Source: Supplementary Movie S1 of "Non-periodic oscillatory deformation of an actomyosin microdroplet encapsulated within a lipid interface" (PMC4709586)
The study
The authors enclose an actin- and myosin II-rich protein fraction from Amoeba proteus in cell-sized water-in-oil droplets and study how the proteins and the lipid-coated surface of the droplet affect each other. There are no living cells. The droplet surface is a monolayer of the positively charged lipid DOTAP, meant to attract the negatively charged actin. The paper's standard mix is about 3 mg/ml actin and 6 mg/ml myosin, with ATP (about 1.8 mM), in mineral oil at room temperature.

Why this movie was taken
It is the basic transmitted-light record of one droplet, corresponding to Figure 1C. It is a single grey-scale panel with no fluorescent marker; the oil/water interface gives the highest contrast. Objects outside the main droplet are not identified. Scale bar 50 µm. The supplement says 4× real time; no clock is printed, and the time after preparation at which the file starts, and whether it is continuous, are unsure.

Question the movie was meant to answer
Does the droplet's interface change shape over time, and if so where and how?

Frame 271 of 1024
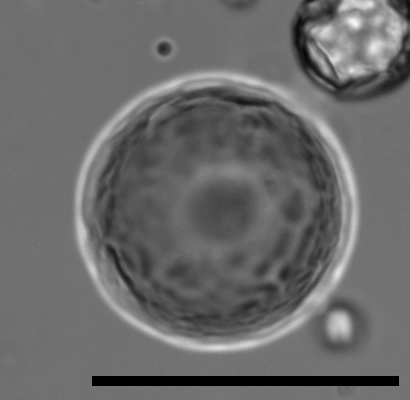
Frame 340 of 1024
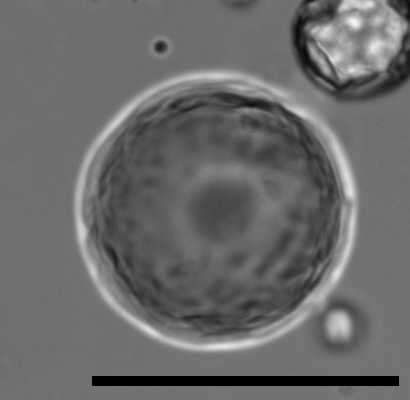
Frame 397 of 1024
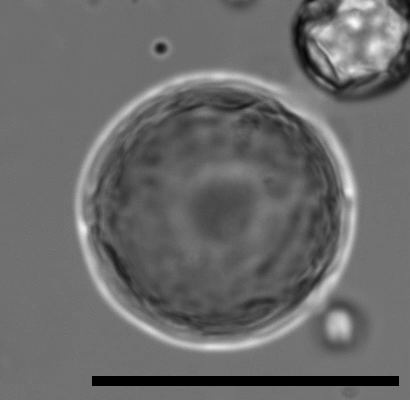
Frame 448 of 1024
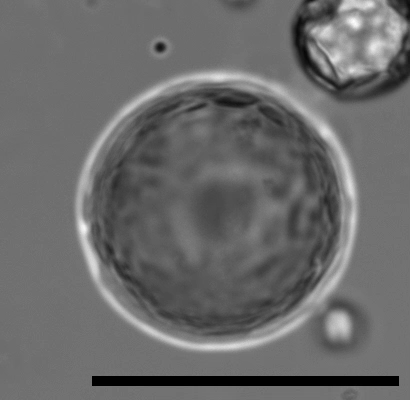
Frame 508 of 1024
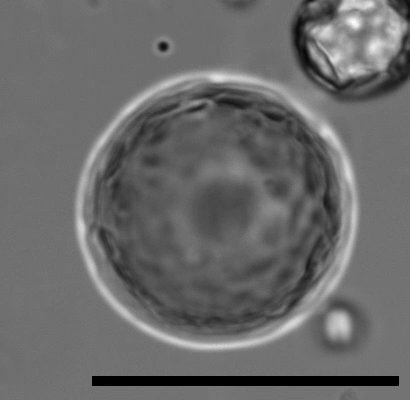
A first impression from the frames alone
The zone of dark inner patches seems to migrate around the droplet in one direction. Frames: the most conspicuous inner patches lie toward the small bright object (lower right) around 264-410, on the right around 439-556, toward the large neighbour around 614-760, toward the top and left shoulder around 790-877, and on the left and lower left around 907-1024. Other sectors are often smooth at those times. The notes treat the patches as local and unordered. Inference: a slow circulating zone of contraction, or layer material redistributing around the droplet, could produce this. There are exceptions: bars return on the lower right at 583, and a patch stays near the neighbour to the end. At most part of one circuit is seen, so it could be random drift or slow tilt.

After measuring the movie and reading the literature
Dark patches wander around droplet; circulation unproven
In one protein-filled droplet, the sector with the most surface patches shifted part of the way around once, without the surface material turning, and a single partial lap cannot be told apart from random flickering.

This is one droplet, one movie and less than one lap. The tests that would settle circulation (repeat laps, other droplets, labelled actin) cannot be run here, and the best available direction test finds a simulated moving zone in only 5 of 40 runs.

The droplet is a purified actomyosin mix pulling on its own oil surface. Four of five claimed steps are in the pixels: the lower right, right and neighbour side ranked first of eight sectors in turn, and the top second, each about 1.8-2.2 times the annulus mean. The fifth, left to lower left, ranked only fourth. A standing patch at 45-65 degrees, renewed lower-right activity near 540-600 and a lower-left flare near 250 break the order.

The material does not go round. The pattern shifted about 1 degree over frames 264-1024, against about 300 needed, while injected rotations of 4 and 2 degrees were recovered. Patches come and go in place; what shifts is where they are strongest. Tilt is unlikely: rim sharpness barely tracks the patches (r=-0.08) and the neighbour stays fixed.

Is the shift directed? The best fit, +300 degrees per 760 frames, survives three annulus centres, and counter-clockwise power exceeds clockwise. Under nulls that keep the pattern's memory but have no preferred direction, that asymmetry arises in 15-33% of cases. Coherence and asymmetry together are rarer: 12-15% under a heavy-tailed null, 2.5-5% under red noise. One null gave 0 of 120, but it was invalid because it forbids chance asymmetry. Frames 1-512 show no consistent direction. So there is a hint, not a demonstration.

Frame 1 matches the paper's Fig. 5A at 31 min, a 102.4 s record. At an inferred 10 frames per second, the pattern's memory of about 80 frames fits the published 7.83 s relaxation; the march spans about ten memory times. The authors model random pulling and restoring and show one-sided agitation in another droplet. Random relocation of clustered pulling is therefore the best account, about 68%; circulation about 25%. That bundles cause these patches is inferred, since actin is unlabelled here.

The paper averages over angle and does not report circulation. In the nearest other paper opened, PMC7349012, cortical material itself travels; PMC7295813's waves run inward. Movie S2 shows no circuit but tests this poorly. Angle-time maps of the authors' other recordings at 27-35 min would decide: the same direction over repeated laps would revive the idea.

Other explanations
1. A slowly circulating zone of contraction over non-rotating material, about 25%. For: stable +300 deg fit; simulated moving zones give median log ratio 0.81-0.83, like the 0.86-1.10 seen; joint p=0.025-0.05 under red noise. Against: joint p=0.12-0.15 under the heavy-tailed null; under one lap; fifth leg fails; 45-65 deg band; nothing in frames 1-512; not seen in S2.
2. Rotation of the droplet or layer material carried around, below 2%. Against: about 1 deg net shift versus about 300 needed, both controls working. Small local slips do exist: 270 deg sector +0.55+/-0.13, 90 deg sector -0.42+/-0.09 deg per 20 frames, opposite in sign.
3. Tilt, focus or stage change, about 5%. For: small radius change, bead focus change. Against: rim sharpness by sector barely correlates with patch texture (r=-0.08, time-shift null s.d. 0.04) and its best band speed is opposite (-340, weak); neighbour fixed and evenly sharp.

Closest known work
Nearest, PMC4709586 (source, opened): same droplet, random dents, one-sided agitation in another droplet. Left as new: only the description that the strongest sector shifted part of one lap in 1 droplet, direction unproven.
PMC7349012 (opened by keyword): minimal actomyosin cortices in emulsion droplets develop large-scale directional cluster motion; its ring model gives a cluster moving 'like a propagating wave'. Same: confined actomyosin at an oil interface. Differs: there the material travels, here it does not.
PMC7295813 (opened by keyword): periodic actomyosin waves in extract droplets, but edge to centre, plus tug-of-war positioning.
Abstract openings only: PMC7173961 (centring and symmetry breaking); PMC8982894 (periodic contraction waves travelling around mouse blastomeres, living and repeated). Five searches (18, 19, 20, 24, 25) found no circulating active zone over static material in purified actomyosin droplets.

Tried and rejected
Net phase of angular mode 1: missed an injected rotating band (p about 0.7), so its null result does not count. Direction index: found injected bands of 1 and 2 s.d. (p=0.03, <0.01), 0.5 s.d. p=0.06. Checks produced no output; rerun lighter. The a check heavy-tail null gave p=0.000 (0 of 120) for asymmetry and coherence, which would favour circulation; I discarded it because it forces the two directions to equal power in every surrogate, removing chance asymmetry, and it was replaced in a check by one that keeps random amplitudes. Stationary-patch simulations: asymmetry p=0.05-0.12 with a check's settings (too short-lived) and 0.08-0.11 with a check's; log-scaled 0.03-0.09. Their angular clustering was not matched. Centroid tracking of internal specks was ambiguous.

